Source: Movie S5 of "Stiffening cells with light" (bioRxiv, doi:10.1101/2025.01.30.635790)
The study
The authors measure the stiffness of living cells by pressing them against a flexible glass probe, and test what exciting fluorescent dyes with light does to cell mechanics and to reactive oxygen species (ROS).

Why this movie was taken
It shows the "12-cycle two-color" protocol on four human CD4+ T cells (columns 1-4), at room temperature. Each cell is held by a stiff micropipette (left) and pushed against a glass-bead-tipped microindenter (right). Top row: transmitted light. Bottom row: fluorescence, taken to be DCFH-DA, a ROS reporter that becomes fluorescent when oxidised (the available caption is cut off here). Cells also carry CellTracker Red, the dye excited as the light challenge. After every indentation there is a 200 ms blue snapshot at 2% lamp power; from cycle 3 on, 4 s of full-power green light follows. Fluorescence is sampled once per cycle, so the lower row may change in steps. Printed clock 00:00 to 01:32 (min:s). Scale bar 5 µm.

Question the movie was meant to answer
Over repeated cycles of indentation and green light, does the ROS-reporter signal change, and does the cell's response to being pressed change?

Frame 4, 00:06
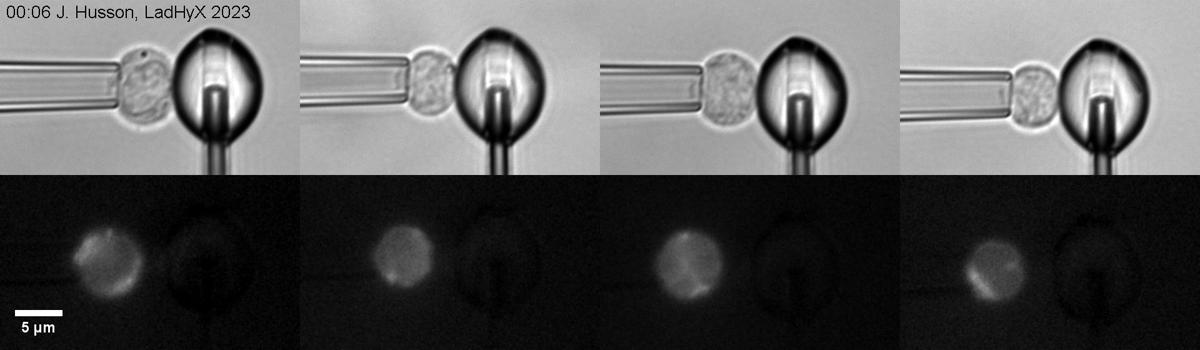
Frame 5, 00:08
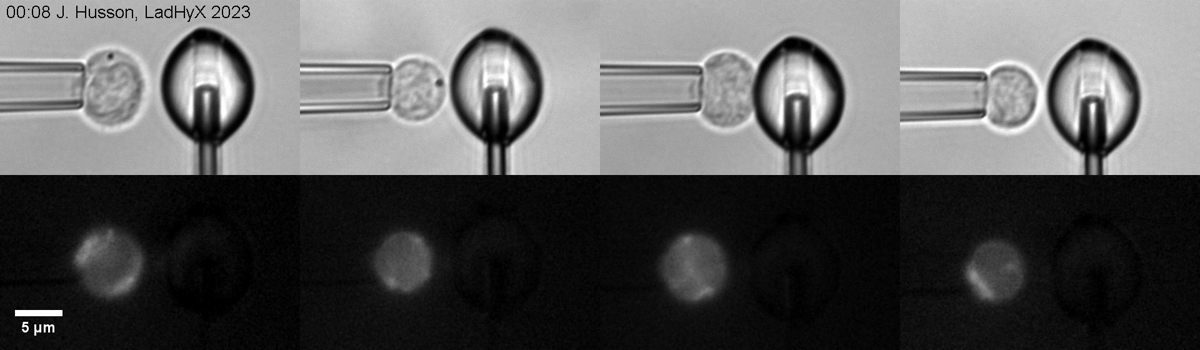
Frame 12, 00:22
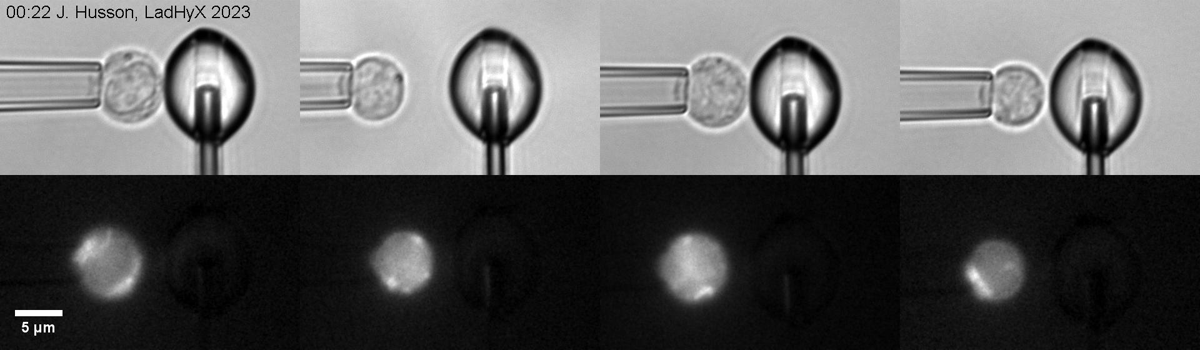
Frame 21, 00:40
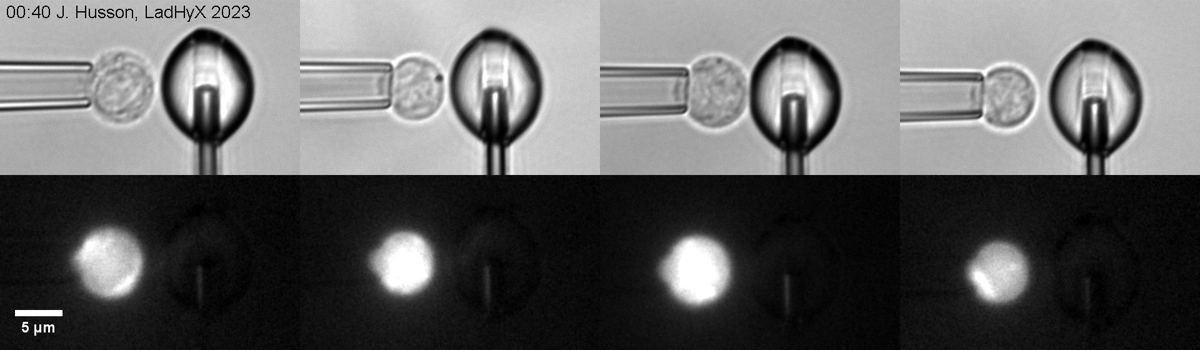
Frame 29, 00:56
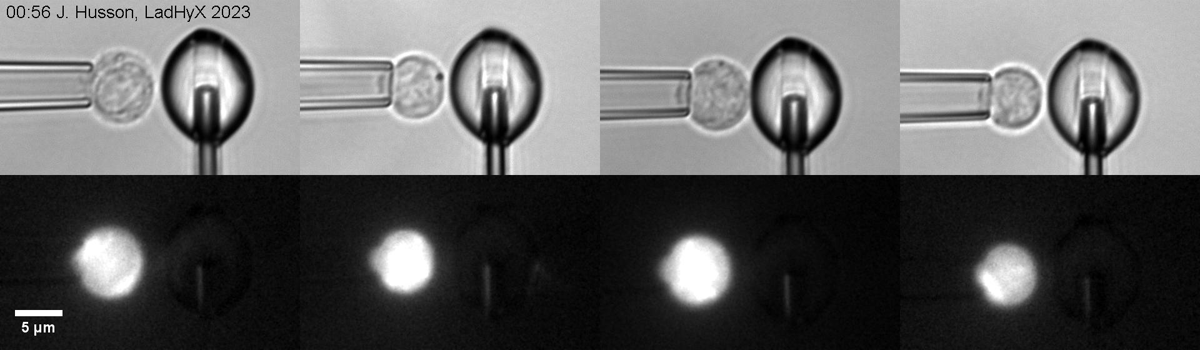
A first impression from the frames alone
The cells are withdrawn earlier in each cycle, a possible second readout of stiffening that begins before the DCF jump. Seen: at matched cycle times the second cell is still on its bead at 00:06, just clear at 00:14, farther at 00:22 and 00:30, and near the far limit by 00:38-00:46, where it stays. The third cell, at 00:36, 00:44, 00:52, 01:00 and 01:08, also sits progressively farther back, then levels off. The notes find the second cell's advance 4 s into each cycle constant at about 2.1 µm, so the approach stays in phase and only the turnaround moves, which argues against clock drift. Inference: if the pipette reverses at a preset force, a stiffer cell reaches that force sooner, so turnaround time reports stiffness independently of bead movement at 2 s sampling. The second cell's shift from 00:06 to 00:14 precedes both the DCF step and the stated green light. That would mean early stiffening from pressing or blue light, or simply a slower first cycle. The third cell's earlier cycles (00:18, 00:28) do not follow the same 8 s phase, so the pattern is clean only from 00:36.

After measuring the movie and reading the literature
Stiffer T cells are pulled back sooner
As four T cells stiffen, the machine reaches its preset pushing force sooner and pulls them back earlier, so the earlier withdrawal mostly restates the paper's known stiffening, and the very first shift, before green light, cannot be assigned to stiffening from this movie.

A T cell on a pipette is driven repeatedly into a flexible glass probe. The reader saw cell 2 pulled back earlier in each cycle and guessed that reversal happens at a preset force, so that timing reports stiffness.

What could not be tested comes first. The movie shows one image per 2 s, so no reversal is imaged, and there is no dark or blue-only 12-cycle movie. The claim of stiffening before green light was testable only indirectly, and the result is mixed.

The observation is real, and it appears in 4 of 4 cells, not two. Cell 2's tip at 6 s moves from +17 to -91 px over cycles 1 to 5 with unchanged start and approach. Its later plateau is the end of the stroke. The untidy phase of cell 3 is simply longer early cycles. The trend is not perfectly smooth: cells 1 and 4 turn back later in cycle 3 than in cycle 2.

The trigger guessed is written in the paper: constant speed to a force threshold, then withdrawal. Denser movies agree, with bead deflection at reversal within 11-17% in five cells. Measured to a fixed deflection, time from contact drops sharply across the light in 2 of 3 lit cells (S3 28.5 to 17.3 frames, S4 71.3 to 40.6). S9 falls steadily without a step, and neither of 2 dark cells shows net shortening. In Movie S5 the approach slope rises from cycle 3 in 4 of 4 cells, and slope reproduces reversal time within 0.25 s in 23 of 29 cycles; six miss by up to 0.9 s, and one deflection per cell was fitted. Because timing and slope come from one force curve, this is not an independent readout.

The first shift, cycle 1 to 2, occurs in 4 of 4 cells, but slope rises in only 3, with overlapping errors in all. In comparison movies the first press reaches 8-17% greater deflection in 4 of 4 usable cells, and at fixed deflection the shortening survives in only 2 of 4. The paper does report 11-52% press-induced stiffening without light, so it probably contributes, but this movie does not prove it.

One caution: fluorescence is replaced every four frames, out of step with the mechanics in 3 of 4 columns. DCF also rises at snapshot 3, earlier than the stated green light would allow, as in Fig. 6C.

Conclusion: a correct observation and a correct guess about the instrument, already explained by the source paper.

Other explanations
1. Higher deflection at reversal on the first press (trigger scatter), for the cycle 1-2 shift: about 40% as the main cause. For: 4 of 4 usable comparison cells; inferred in S5 too (11.7 to 9.5, 10.3 to 9.8, 10.7 to 9.7, 11.0 to 9.7 px), and cells 1 and 4 return to 11.2 and 11.0 px at cycle 3, matching their later reversal. Against: cells 2-4 also have higher median slope. Cannot explain the later trend: fixed-deflection time falls in S3 and S4.

2. Clock or camera drift (<1%): start and approach repeat in 4 of 4 cells apart from visible repositioning. Images appear re-zeroed each cycle (inferred), so this constancy is by construction.

3. Fixed-time or fixed-depth reversal (<2%): against Methods; reversal position falls 28.0 to 21.0 px in cell 2; contact-to-reversal roughly halves in lit S3 and S4 while deflection varies by at most 17%.

4. Earlier contact because the cell was moved closer: against in cell 2 (estimated contact moves later, 2.5 to about 6 px). Contributes in cells 3 and 4.

5. Blue snapshot (2%) causing the cycle 1-2 shift (about 3%): not testable here; the paper reports cycle 1-2 stiffening with no light, and dark S3 shortens too.

6. First-press seating in the pipette: not excluded; authors argue against a geometric cause.

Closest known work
Nearest: the source preprint 10.1101/2025.01.30.635790 (opened). Same cells, trigger, press-induced and light-induced stiffening. Left as new: only that timing is visible in the movie.

PMC4746699, Guillou 2016 (opened in passages): profile microindentation to a preset threshold force; then holds position for relaxation, endothelial cells, softening with cytochalasin D.

PMC6632168 (opened in passages): at constant force, depth falls as stretched keratinocytes stiffen; the depth form of the same relation, no light.

PMC4711060 (search opening only): channel entry time at fixed pressure as a leukocyte stiffness readout.

Seven searches in all; nothing closer.

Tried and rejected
My first version treated the cycle 1-2 shift as about 80% press-induced stiffening; the fixed-deflection test and error ranges did not support that, so it was lowered. Fit-free bead rise times agree with the fits: S3 lit 18.7, 18.1, 11.5, 10.8; S3 dark 22.1, 17.5, 19.8, 18.6; S4 36.4, 40.1, 23.0, 20.5; S8 34.1, 34.8, 35.5; S9 31.2, 29.2, 26.6, 25.2 frames. Retraction speed varied 60-85 px/s: the cycle 1-2 shift stays earlier in 4 of 4. Whole-cell templates failed for deformed or cropped cells and were replaced. S9 pipette tracking failed after cycle 1, so its later times assume cycle 1 speed; S8 cycle 1 has a jump and was excluded. Rejected: cell 2's plateau as a stiffness plateau; cell 3's early cycles as irregular. Fitted deflection of 1.05-1.09 µm implies about 0.38 nN/µm at 0.4 nN, against a 'typical' 0.6; probe constant unknown, so no absolute stiffness is claimed.

